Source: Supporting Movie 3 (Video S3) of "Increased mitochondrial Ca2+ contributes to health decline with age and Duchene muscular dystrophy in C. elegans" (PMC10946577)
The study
The authors use live calcium imaging in C. elegans to ask what mitochondrial calcium does in body wall muscle during ageing and in a muscular dystrophy model, and test the mitochondrial calcium uniporter MCU-1 by mutation, RNAi and the drug Ru360.

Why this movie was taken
Ru360 is used as an inhibitor of mitochondrial calcium uptake but enters intact mammalian cells poorly, so its action in living worms had to be checked. One panel shows body wall muscle of a wild-type adult (strain ATU2301, goeIs3; aceIs1; exact age not stated) grown from egg on 10 µM Ru360 and immobilised with polystyrene microspheres. Green: GCaMP in the muscle cytosol; red: LAR-GECO targeted to muscle mitochondria. Both get brighter when calcium rises. Spinning-disk confocal, 60x, one image per second, stated as 1 min, played at 10 fps; the file holds repeated frames and no clock is printed. Scale bar 5 µm. The untreated comparison is not in this file.

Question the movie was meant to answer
In muscle of a Ru360-treated worm, how do the cytosolic and mitochondrial calcium signals behave over time, and are they related?

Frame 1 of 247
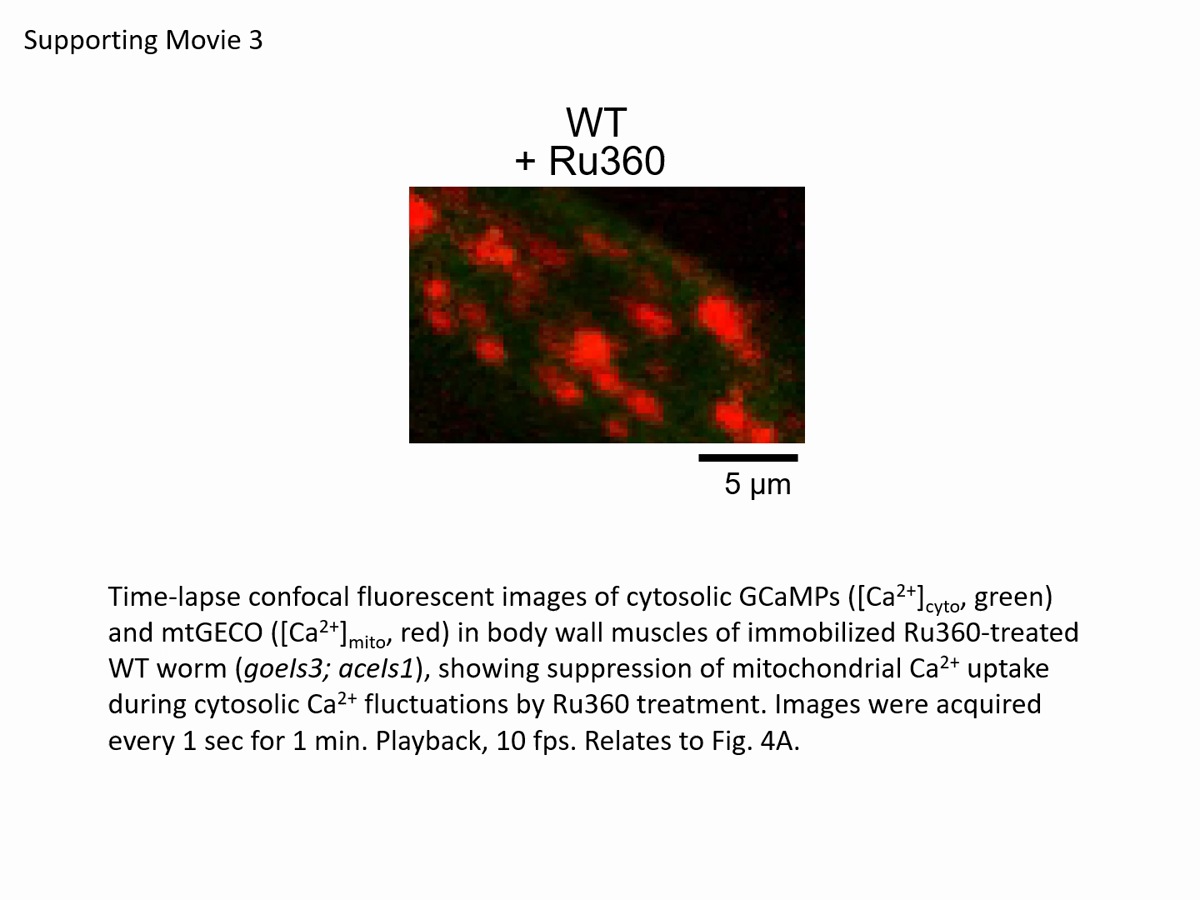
Body wall muscle drives the worm's bending. From other work, acetylcholine from motor neurons depolarises the cell, calcium enters through the L-type channel EGL-19, and the ryanodine receptor UNC-68 releases more from the sarcoplasmic reticulum. SERCA and other transporters then clear it, so cytosolic calcium rises and falls with each contraction. Mitochondria can take up part of each rise through MCU-1, driven by their membrane potential, which can stimulate ATP production but is harmful in excess. Ru360 blocks the uniporter pore. If it reaches these mitochondria in the living worm, cytosolic rises should continue while matrix calcium follows weakly or not at all.

The muscle appears to be near rest now: GCaMP is faint throughout the cytosol, with a slightly stronger band along the edge of the muscle, so cytosolic calcium is probably low. LAR-GECO marks separate round and elongated mitochondria, some in rows along the muscle's length. Their strong signal does not prove that the matrix is calcium-loaded, because a single-wavelength sensor also brightens with sensor amount, mitochondrial clustering, focus and display scaling. The unequal brightness among mitochondria is equally ambiguous. One frame cannot show whether uptake is blocked; the test is whether LAR-GECO changes when GCaMP next rises.

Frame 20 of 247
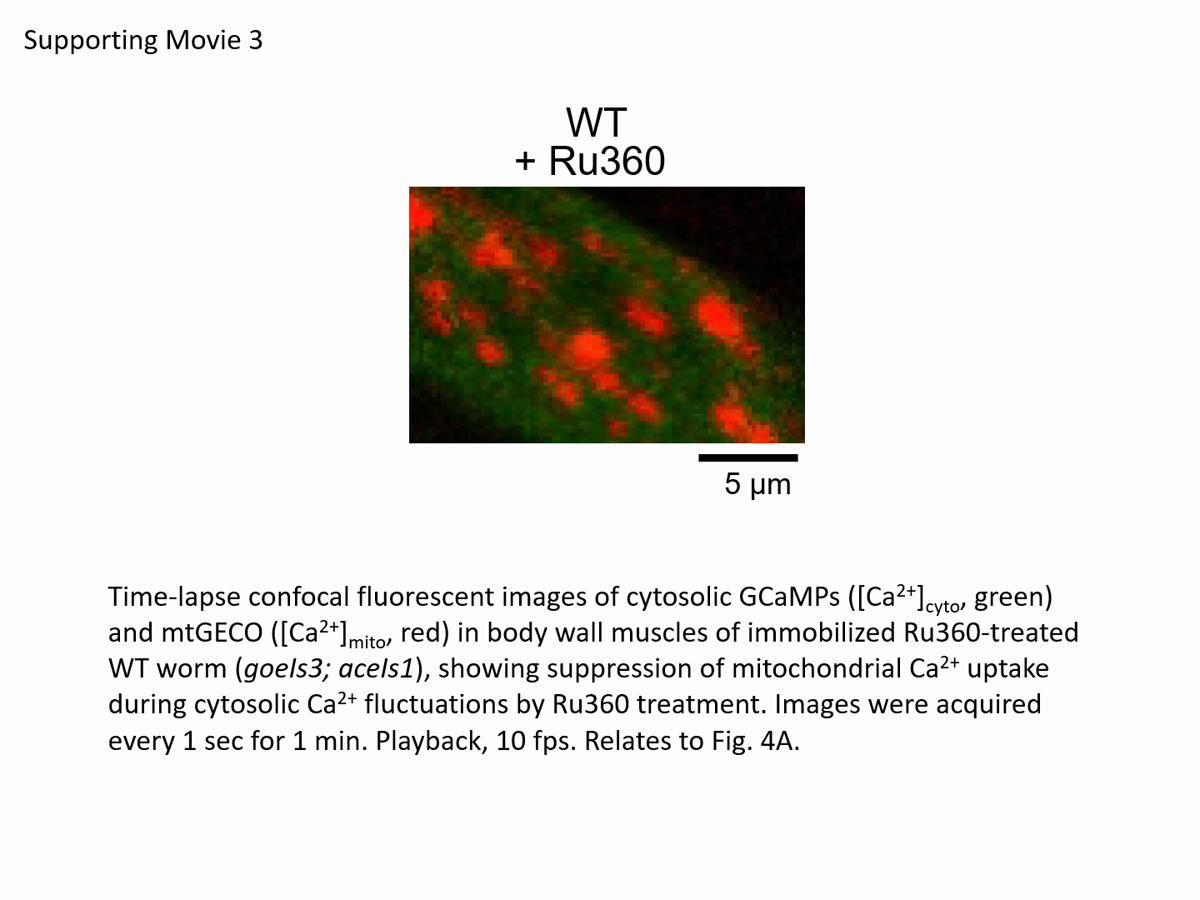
The muscle has begun a cytosolic calcium rise, led by its flank, and its mitochondria have not followed. GCaMP first brightens in a strip along the flank opposite the outer edge, where it builds over about two seconds behind a sharp border while the cytosol beside it stays near rest. It then rises throughout the mitochondria-rich cytosol at once, with the strip no longer increasing. A wave spreading from the strip should reach the nearest cytosol first, and it does not, so the strip is probably a neighbouring muscle cell that fired first, with shared motor neuron input or gap-junction coupling recruiting the main muscle after it. The mitochondria keep nearly the same positions, so movement alone is unlikely to explain the rise.

LAR-GECO does not brighten with GCaMP, and the less bright mitochondria stay level within their scatter. This is what a blocked uniporter would produce, and it suggests the drug leaves cytosolic calcium signalling working. However, uptake could still lag behind this early rise, and the brightest mitochondria may be too close to display or sensor saturation to show an increase.

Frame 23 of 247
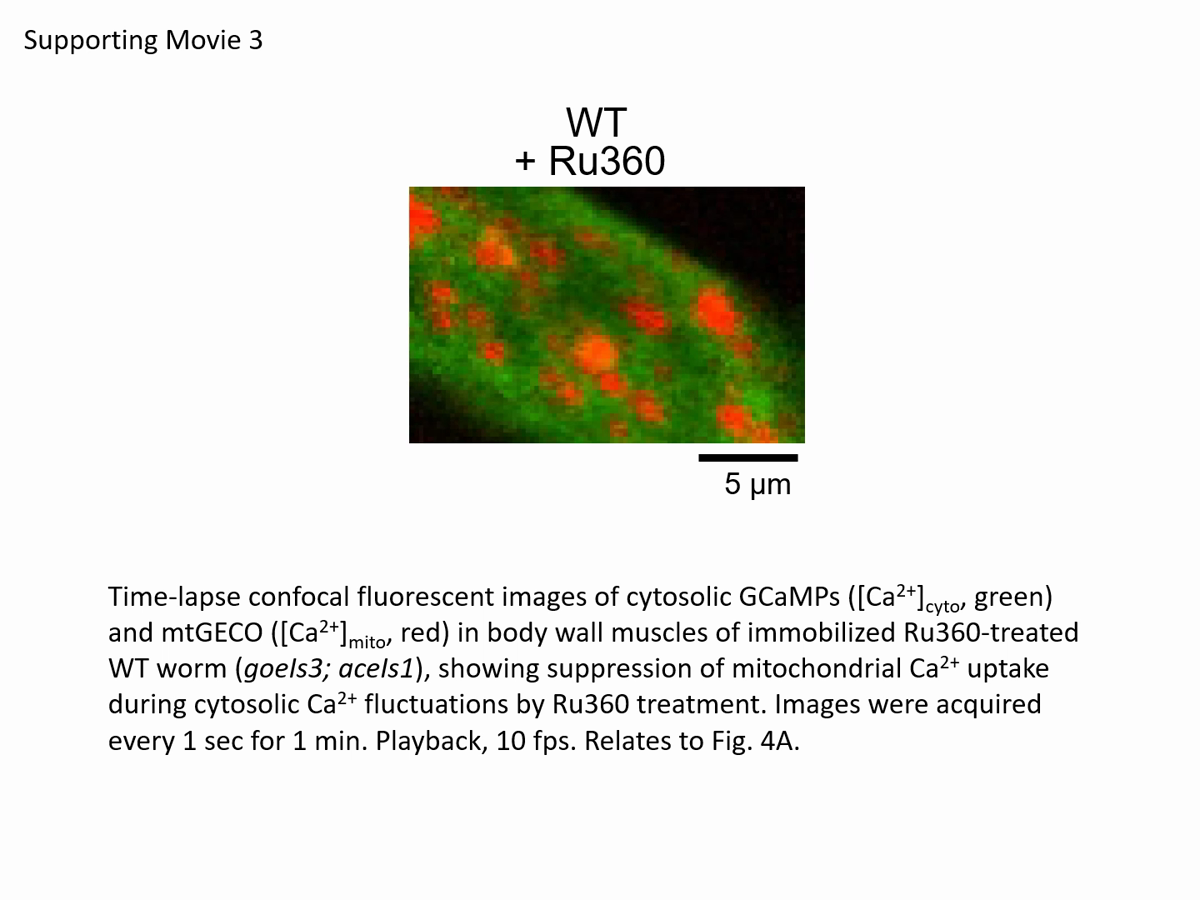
The muscle's cytosolic calcium now climbs steeply, and the matrix signal still does not follow. GCaMP roughly doubles throughout the cytosol and along both flanks, strongest beside the mitochondrial cluster near one end of the view. This interval spans one acquired image, about a second, so near-synchronous EGL-19 entry, probably amplified by UNC-68 release, is more likely than slow diffusion from one side. Frame 20 caught only the foot of this rise in the main muscle, after the flank strip had led it.

The LAR-GECO display gains a faint haze in the cytosol between mitochondria, in proportion to GCaMP, so this is probably GCaMP spill-over. Mitochondria gain no more than that haze. Two large ones change hue because GCaMP signal now overlaps them, probably from cytosol above or below, which is not evidence of calcium uptake. Mitochondria shift by up to about 0.4 µm, perhaps from a small contraction. The uncoupling fits MCU-1 block, but delayed uptake remains possible, and the brightest mitochondria may be saturated.

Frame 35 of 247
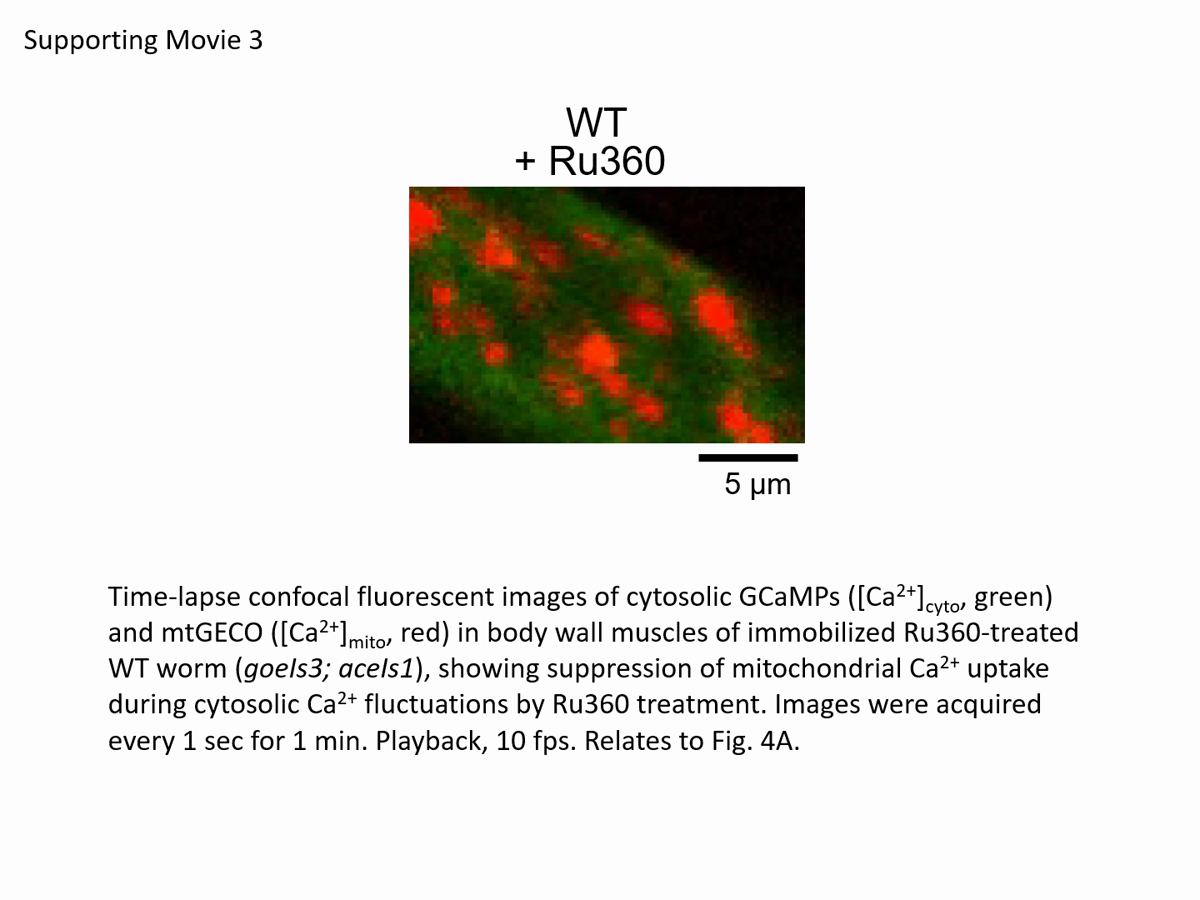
The muscle is now clearing its cytosolic calcium, and its mitochondria still show no clear delayed uptake. GCaMP falls only slightly in the first second, then fades steadily along both flanks and between the mitochondria, losing about half of its rise in roughly four seconds at the stated one image per second. SERCA (SCA-1) probably returns most of this calcium to the sarcoplasmic reticulum, while plasma-membrane pumps and sodium–calcium exchangers export the rest. GCaMP's own unbinding can lengthen the apparent decay. If MCU-1 is blocked, this recovery did not require uptake through it, although an untreated muscle might clear calcium faster.

The LAR-GECO signal stays nearly steady while GCaMP falls. The two large mixed-hue mitochondria return toward their earlier appearance as GCaMP fades, supporting cytosolic overlap. A few others look slightly crisper, but that is within what reduced overlap or focus could cause. Uptake lagging by a second or two is now less likely, though saturation could still hide a change in the brightest mitochondria.

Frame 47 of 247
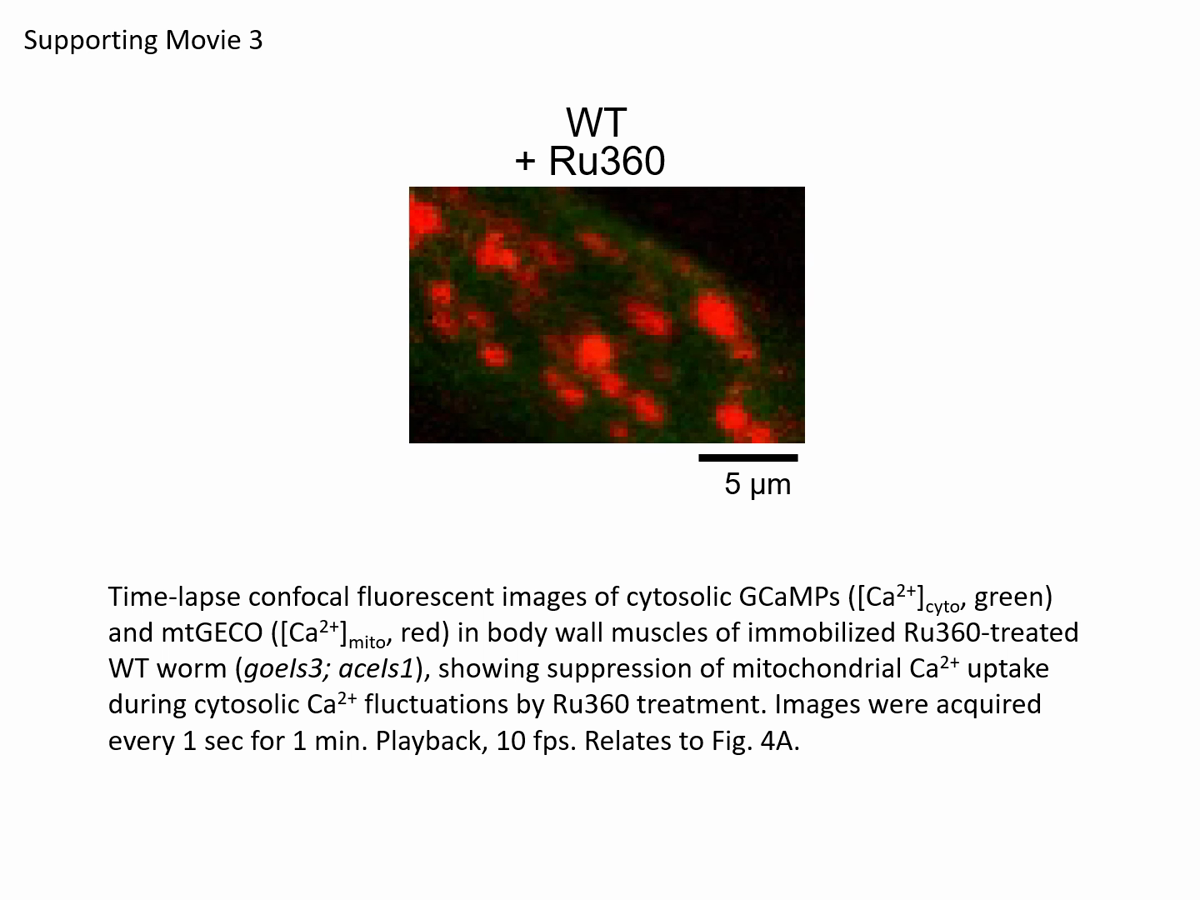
The muscle completes its recovery and returns close to resting cytosolic calcium, without the matrix showing a gain or a later loss. GCaMP falls quickly over the first second or two, most obviously along the flank opposite the outer edge, then levels off at a faint signal that remains strongest along the outer edge. Fast-then-slow clearance is what pumps such as SCA-1 would produce as their substrate runs down, though GCaMP unbinding also shapes it. The rise and fall in the main muscle took roughly nine seconds. Dissected worm muscles fire spontaneous bursts of about ten action potentials, roughly one burst every ten seconds (PMC8937234), so one such burst probably started it and slow clearance prolonged it.

LAR-GECO stays nearly steady, even in dimmer mitochondria that are less likely to be saturated; their slightly crisper outlines fit reduced GCaMP overlap or focus. Mitochondria that had loaded calcium might now be slowly losing it by exchange, but no such decline is visible. This strengthens the case for blocked uptake, although only an untreated muscle can show that Ru360 is the cause.

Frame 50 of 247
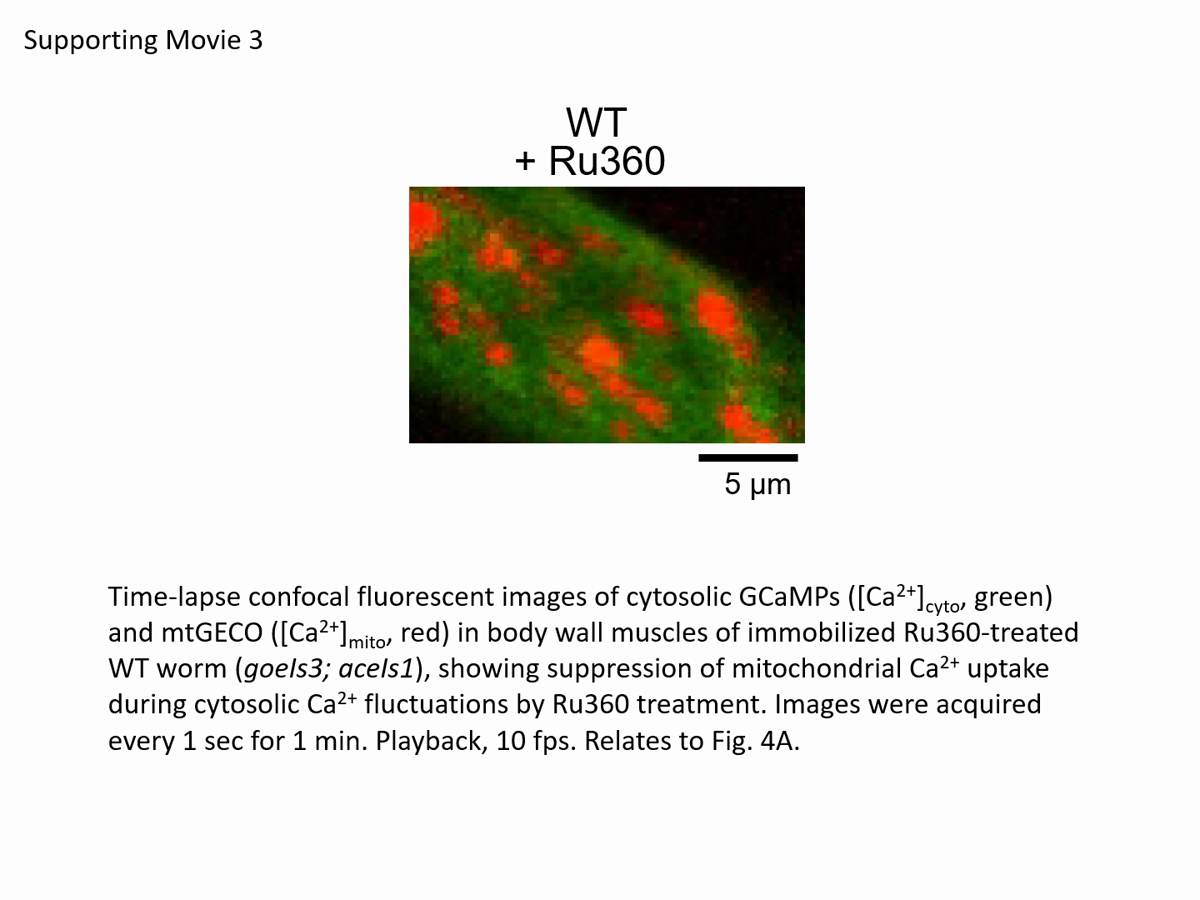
The muscle fires a second cytosolic calcium rise almost as soon as the first has cleared, and the matrix again does not follow. GCaMP brightens through the whole cytosol and along both flanks within about one acquired image, too abruptly to show where the rise began. A new burst of action potentials, with entry through EGL-19 and probably UNC-68 release, would explain this. The strong response so soon after recovery suggests that excitation and calcium supply are still working under Ru360.

The mitochondria now meet a second rise from a near-resting cytosol, yet LAR-GECO does not increase beyond the faint haze that appears across the cytosol with GCaMP, probably spill-over. Smaller mitochondria look fainter only because that haze lowers their contrast, and large ones change hue where GCaMP overlaps them. Some inner mitochondria move by a few tenths of a micrometre while the large one near the outer edge barely moves, so the muscle probably contracts slightly. The repeat makes blocked uptake more convincing, although slower uptake must still be checked.

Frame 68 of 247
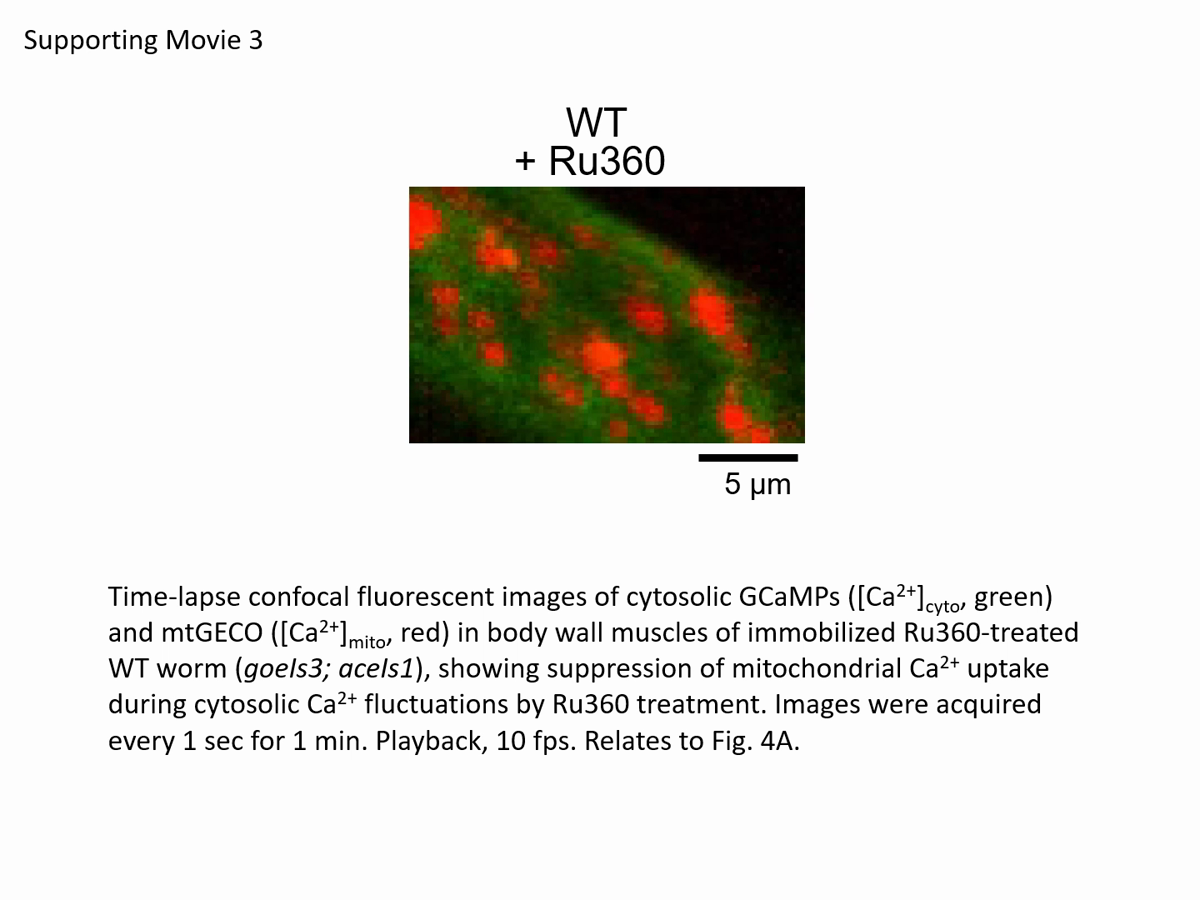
The muscle reaches the peak of a second calcium cycle and clears part of it, and its mitochondria again show no visible uptake. Cytosolic calcium was still climbing at the last note. GCaMP peaks within about a second, higher than in the first rise, then fades throughout the cytosol with a similar half-time of about four seconds, so SCA-1 and plasma-membrane exporters still work. About two fifths of the rise remains. The fall nearly stops in the last second, and the flank strip edges up slightly, so another burst may be starting before recovery is complete. GCaMP is again strong beside the mitochondrial cluster near one end of the view, so that site may have strong local release, or simply more sensor or thicker cytosol.

LAR-GECO stays nearly constant through peak and recovery, in dim as well as bright mitochondria. The mixed hue of the large ones fades with GCaMP, as overlap predicts. Slow uptake should have appeared by now, so two cycles without it favour blocked MCU-1, though a small matrix change could escape detection.

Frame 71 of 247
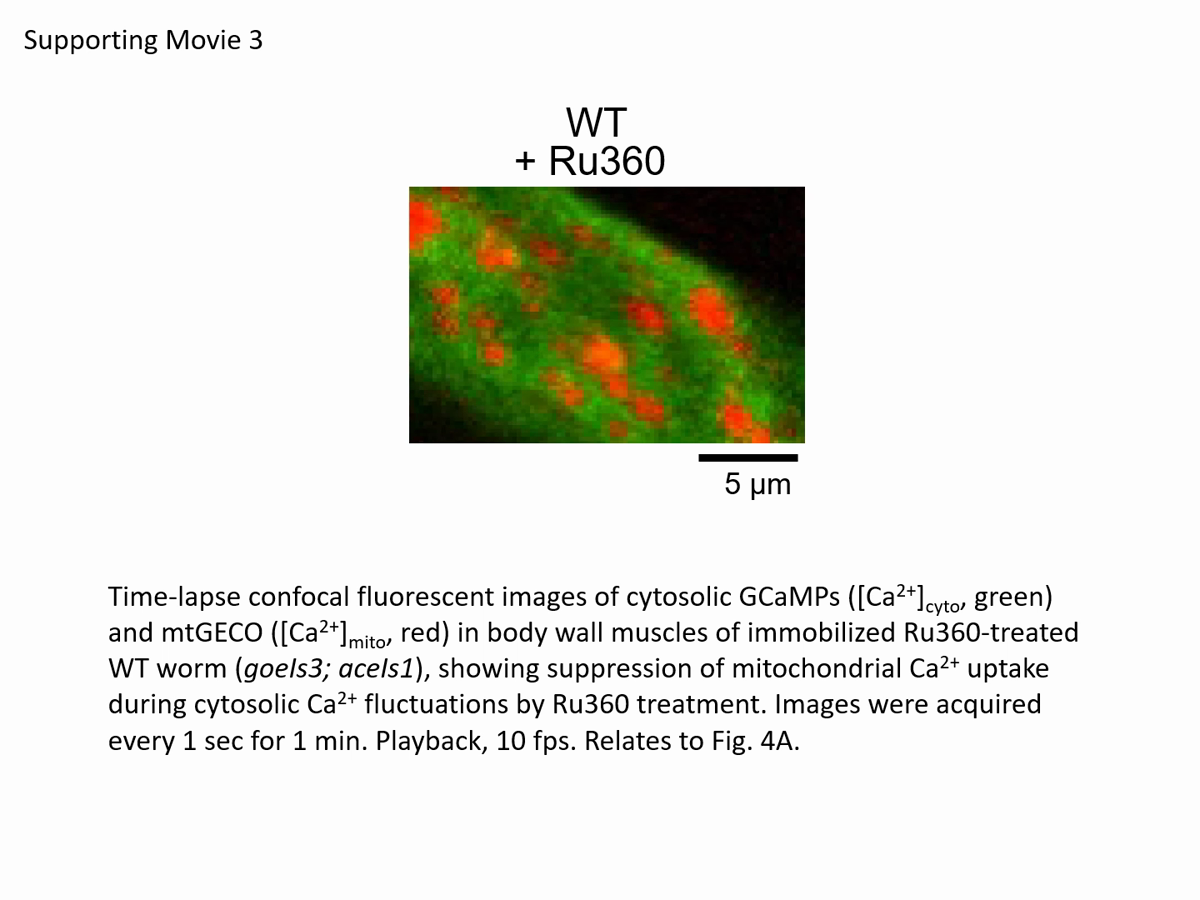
The muscle starts a third cytosolic calcium rise before the second has fully cleared, and its mitochondria again do not follow. GCaMP brightens along both flanks and between the mitochondria within about one acquired image, so a new burst of action potentials probably drove EGL-19 entry and UNC-68 release. The steep onsets now fall about nine and then seven seconds apart, suggesting repeated excitation, perhaps from motor neurons still active in the immobilised worm; burst firing roughly every ten seconds is known from dissected muscle (PMC8937234). The muscle's calcium stores and channels evidently recover fast enough to respond again.

LAR-GECO gains no brightness in bright or dim mitochondria beyond the haze that follows GCaMP across the cytosol. Small ones look less distinct against it, and the large central one changes hue where GCaMP overlaps it. Closely spaced rises could let matrix calcium accumulate if uptake outpaced efflux, but no stepwise increase is visible. That favours blocked MCU-1, although this third rise has only begun and saturation still limits the brightest mitochondria.

